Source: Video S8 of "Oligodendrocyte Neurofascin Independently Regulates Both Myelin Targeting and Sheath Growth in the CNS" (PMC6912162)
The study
The authors use zebrafish and mice to ask what the cell adhesion molecule Neurofascin does in oligodendrocytes, the myelinating cells of the central nervous system. In zebrafish they film individual oligodendrocytes in the living spinal cord.

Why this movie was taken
It is part of a comparison of myelin sheaths over time in control and Neurofascin B-depleted larvae. This animal was injected with a morpholino against nfascb. It is Tg(sox10:KalTA4, UAS:mEGFP), so membrane-tethered GFP (shown in grey) outlines oligodendrocytes, their processes and their sheaths. Imaging in this series began at about 2.5 days post-fertilization. Single panel, confocal z-stack projection, lateral view, anterior left, dorsal up. The printed clock runs from 00:00 to 03:00, taken as hours:minutes; 16 frames imply about 12 min per frame. No scale bar is visible.

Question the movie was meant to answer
What happens to the length and position of individual myelin sheaths over time in this animal?

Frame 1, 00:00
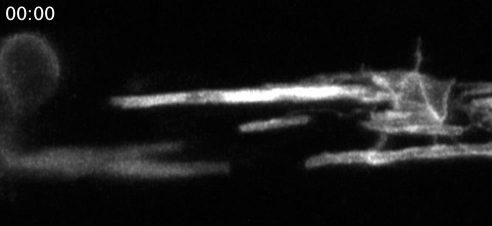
Oligodendrocytes in the larval spinal cord are building myelin at about 2.5 days, each extending processes to several axons and spreading membrane around and along each one as a sheath. Sheaths normally lengthen along the axon until growth slows or a neighbour blocks them, and the gaps left between them can become nodes of Ranvier. Glial Neurofascin is known from other work as the adhesion molecule that binds the axonal Contactin–Caspr complex at the sheath edges, and zebrafish Nfascb localises there too (PMC6805957). Here nfascb is knocked down, so the movie asks whether sheath ends still advance, hold or slip.

The cell on the posterior side is already past first contact: membrane GFP outlines straight sheaths aligned with the axons, fine processes, and an angular, boxy profile that is probably its body. Membrane spread over a neuronal cell body could look similar, and such wraps occur in nfascb mutants and young wild types (PMC6805957). A connecting process joins the profile to the ventral sheath, presumably supplying membrane. The long dorsal sheath is crossed by a dimmer stretch. A short sheath beneath it has both ends visible, and a fine wavy process seems to link it to the body region.

Anteriorly, a fainter rounded profile tapers ventrally toward two dim sheaths, probably another oligodendrocyte's body, though a neuron is possible. Bare stretches leave apparent room for growth, although unlabelled sheaths could occupy them. One frame cannot show a Neurofascin defect.

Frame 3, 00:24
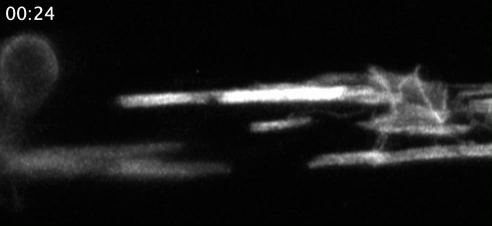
The posterior oligodendrocyte is still remodelling its sheaths, and over these 24 minutes it adds no clear net length. Its short sheath shortens from one side: the anterior end withdraws toward the cell body while the posterior end holds, so this is retraction of one edge rather than the whole sheath sliding. The anterior tip of the dorsal sheath also pulls back slightly. The ventral sheath sends a thin taper forward by 00:12 and has lost it by 00:24, a probing edge that did not consolidate. The cell body and the anterior sheaths stay nearly in place, so tissue drift does not explain this.

Weak edge adhesion after nfascb knockdown could contribute, but young control sheaths also extend and retract.

The dorsal process shrinks to a stub, probably an exploratory contact being withdrawn. Along the dorsal sheath, a dim stretch darkens beside a sharply bounded bright segment, so the earlier "long sheath" may be two sheaths or one of uneven thickness.

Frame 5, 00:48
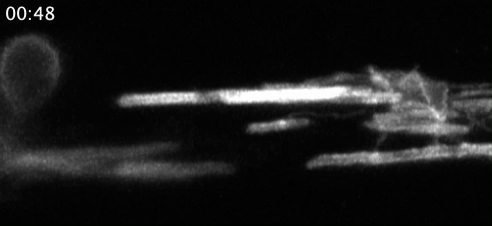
The posterior oligodendrocyte keeps testing its surroundings while its sheaths roughly hold their length and position. The short sheath's anterior edge, which had withdrawn, probes forward as a thin taper by 00:36, then partly falls back while its posterior end stays nearly fixed. This looks like a fluctuating edge, not progressive retraction or sliding. The anterior tip of the dorsal sheath holds, and the ventral sheath's tip only flickers.

The dorsal process regrows well beyond its stub by 00:36 and is short again by 00:48. I earlier read it as a contact being withdrawn, but it is better seen as a repeatedly extending protrusion, probably actin-driven.

Beneath the body, the anterior link to the ventral sheath thins while a second link becomes clearer. The cell may be shifting its membrane supply route, though strand movement in depth could mimic this.

Membrane also refills the dark spot along the dorsal sheath, so a stable gap between two sheaths is less likely there, although two thin edges could be meeting.

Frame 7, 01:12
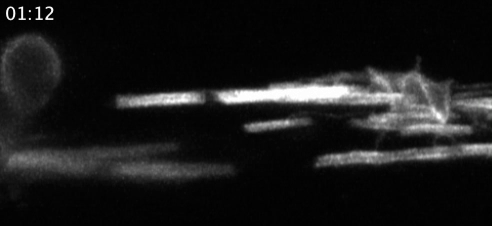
The long dorsal sheath now comes apart at its dim stretch: the membrane bridging it empties by 01:00 and is darker still at 01:12, leaving a narrow gap. The bright segments on either side hold their positions, so loss of the thin bridge, rather than movement of the sheaths, opens it. This revises my last note: two sheaths probably face each other here, perhaps across a future node, although node proteins are not labelled and one sheath splitting would look alike.

The posterior oligodendrocyte gains length at some edges and loses it at others. Beneath its body, a sheath's anterior edge advances, mostly by 01:00, and a lower one separates into a distinct strand, as if broad membrane were resolving onto individual axons. The short sheath lengthens slightly at its anterior end while its posterior end holds, so it grows rather than slides. The ventral sheath's anterior tip withdraws in two steps, further than the small posterior shift of the body, which suggests true edge retraction.

The dorsal process extends long and bent by 01:00, then shortens again, as an exploratory protrusion would. The second link to the ventral sheath dims but persists, weakening the idea of a switched supply route. Mixed edge behaviour alone does not identify a Neurofascin defect.

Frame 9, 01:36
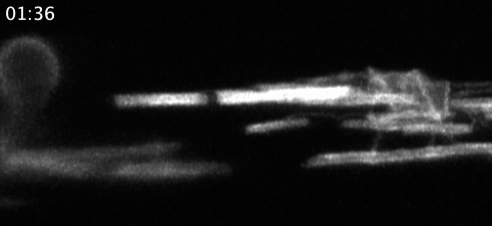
The posterior oligodendrocyte again extends some sheath edges toward bare axon. The ventral sheath's anterior tip moves forward a little by 01:24 and further by 01:36, ending in a thin taper. It regains much of its recent loss while the cell body barely moves, so that retraction was reversible. Beneath the body, another sheath keeps advancing its tapered anterior edge toward the short sheath, probably by spreading a thin leading layer before thickening it. The short sheath ends slightly shorter, giving back its small gain.

Along the dorsal sheath, the dark gap persists at nearly the same width, and the edge of the posterior segment becomes squarer. A bounded gap that lasts over several frames supports two facing sheath ends over a passing thin spot, though no node marker is present.

The dorsal protrusion disappears by 01:24 and does not return by 01:36. The anterior link to the ventral sheath persists and the second is still visible, so both may still supply membrane. Despite nfascb knockdown, edges can still advance and hold here, but without a control comparison their rate and stability cannot be judged.

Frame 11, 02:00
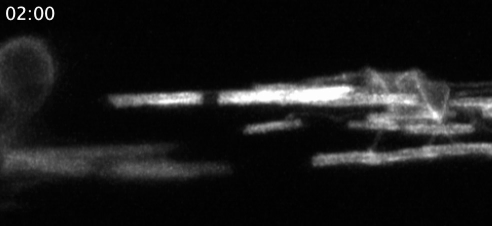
The anterior of the two dorsal sheaths now shifts along its axon with almost no change in length. Its anterior end moves forward mostly by 01:48 while its posterior end backs away in two steps, widening the dark gap. The facing sheath holds its edge and the posterior cell body nearly stays put, so the whole field has not drifted. This suggests sliding, or matched growth and retraction at opposite ends. The rounded anterior profile shifts forward by a similar amount, so local tissue movement could contribute, though the lower of the two dim anterior sheaths keeps its tip in place. The gap, nearly steady until now, is therefore not a fixed boundary, and weak edge anchoring after nfascb knockdown is a plausible cause, not a proven one.

Other edges lose ground. The ventral sheath's taper reaches further by 01:48 and is gone by 02:00, leaving a blunt end behind its starting point. The sheath beneath the body gives back some of its advance, and the short sheath shortens from its posterior end. The links to the ventral sheath persist, so these edges retract while still connected to the cell.

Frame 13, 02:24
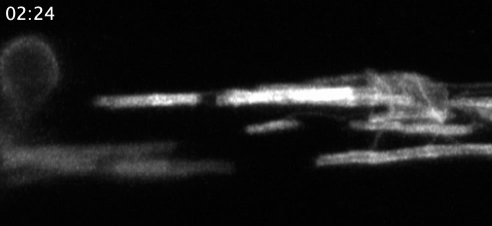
The anterior of the two dorsal sheaths now lengthens as well as shifts, gaining about a tenth of its length in 24 minutes. Its anterior edge pushes along the axon over both intervals, mostly by 02:12, and ends in a tapered, dimmer tip, while its posterior edge gives up much less. The two ends are therefore no longer matched, and simple sliding of a fixed-length sheath cannot explain this interval. Unequal edge growth and retraction could, as could sliding combined with new growth. The rounded anterior profile shifts slightly backward as the sheath tip moves forward, which weakens local tissue movement as the cause. The facing sheath still holds its outer edge, though membrane just behind it dims by 02:24, and the gap is marginally wider.

The short sheath does the opposite: its posterior end withdraws again by 02:12 while its anterior end nearly holds, so it loses about a tenth of its length. Neighbouring sheaths thus change in opposite directions at the same time.

The ventral sheath probes forward again with a thin taper at 02:12 and loses it by 02:24, ending blunt and slightly behind its starting point. This repeated failure to consolidate fits weak edge adhesion after nfascb knockdown, but the extending dorsal sheath shows that edge advance is not generally blocked. The sheath beneath the body nearly holds its position.

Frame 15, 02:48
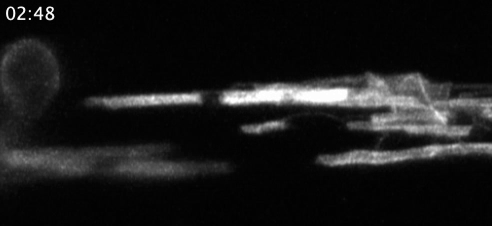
The anterior dorsal sheath keeps lengthening: its anterior edge advances in both intervals behind a thin, dim leading tip, while its posterior edge almost holds. The earlier matched shift has thus become mostly one-ended growth. The facing sheath, steady until 02:36, pulls back slightly by 02:48. The posterior cell body and the rounded anterior profile move a little the same way, so this is probably tissue movement rather than edge retraction, and the growing tip advances against it.

The short sheath now shifts toward the anterior while shortening: its posterior end withdraws clearly and its anterior end advances less. The opposite movement of the cell body argues against drift. A fine arched process still joins it to the region beneath the body, so it retracts without being abandoned. Weakened edge anchoring after nfascb knockdown could permit this, though ordinary remodelling could too.

The ventral sheath's tip slips back at 02:36 and recovers by 02:48, another reversible fluctuation. Its anterior link stays thin and looks beaded at 02:48, but it is no fainter than in some earlier frames, so the connection probably persists.

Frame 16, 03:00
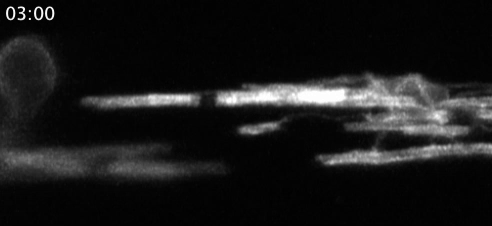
The anterior dorsal sheath keeps its recent growth without clearly adding to it: the thin, dim leading tip of 02:48 becomes slightly brighter and blunter, perhaps as membrane arrives behind the leading edge. Its forward displacement is not clear growth, because the rounded anterior profile, the facing sheath and the short sheath shift by a similar amount the same way and the posterior cell body by less, so tissue movement probably carries them. The gap to the facing sheath keeps its width. The short sheath still loses a little at its posterior end beyond this shared shift, with its arched process attached.

The anterior link to the ventral sheath is clearer and visibly meets it, so the two remain connected. The straight, bright strand across the cell body softens, probably a membrane fold or process rearranging.

Over three hours, edges in this nfascb-knockdown animal advance, retract and sometimes shift together. One dorsal sheath retains growth, the short sheath loses about two fifths of its length, and the ventral tip repeatedly fails to keep its gains. Poor anchoring is plausible, but needs the control comparison.

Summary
Oligodendrocytes extend processes to several axons and spread membrane around and along each as a sheath. The outcome at each edge depends on membrane supply, adhesion to the axon and neighbouring sheaths. In this nfascb-knockdown larva, edges remained active for three hours, and sheaths had different fates.

Until 00:48, edges mostly fluctuated. At 01:00 to 01:12 the initially dim stretch along the dorsal sheath emptied into a dark gap, probably between two sheath ends, and the gap then persisted. The sheath beneath the cell body pushed its anterior edge forward until 01:36. By 02:00, the anterior dorsal sheath had shifted with little length change, widening the gap. From 02:00 to 02:48 it lengthened mainly anteriorly, and it kept that growth to 03:00.

The short sheath lost length, chiefly from its posterior end after 01:36, while a fine process still joined it to the cell. The ventral sheath's anterior tip repeatedly probed forward and ended slightly behind its start. The faint anterior sheaths changed little.

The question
The movie answers partly. From 01:36 to 03:00 the anterior dorsal sheath lengthened by roughly a quarter. The short sheath lost about 40% of its length between 00:00 and 03:00, with its anterior end finishing near its start. The visible ventral end showed a small net retraction, but that sheath's full length lies outside the view. Most position changes therefore came from unequal movement of the two ends. The clearest candidate for whole-sheath movement is the anterior dorsal sheath between 01:36 and 02:00, though matched growth and retraction would look alike. The neighbouring rounded profile shifted too, but it later returned while the sheath did not, so tissue movement alone is unlikely. Small tissue shifts limit precision.

In two companion movies of this study, followed for six hours, one isolated sheath roughly doubled in length and another grew by nearly half. Their genotype is not stated in what I have, and young sheaths on ventral reticulospinal axons also stall or retract in larvae without this knockdown (PMC7523326). The movie therefore cannot attribute these behaviours to Neurofascin B loss.

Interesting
1. A gap emerged within an apparently continuous dorsal sheath (a passing dark spot at 00:24, lasting from 01:00). It may be a forming node, or one sheath thinning and splitting. I am fairly sure of the gap, unsure of its origin. Labelling neighbouring oligodendrocytes in different colours and imaging an axonal node marker would separate these.

2. The short sheath shrank while the anterior dorsal sheath grew, and the short sheath stayed connected. This suggests local control of each sheath rather than one cell-wide programme, if both belong to the same cell, which is uncertain. Single-cell labelling with sheath-targeted calcium imaging, plus manipulation of individual axons' activity, could test it.

3. The brightest stretch of the facing dorsal sheath retreated to its posterior part between 01:48 and 02:36, although its anterior edge held. Wraps may be thinning or redistributing, or an overlapping sheath may be moving. I have low confidence, because signal there is saturated, the average signal fell only about a tenth, and the image is a depth projection. Unsaturated optical sections, followed by electron microscopy of the same sheath, could decide.

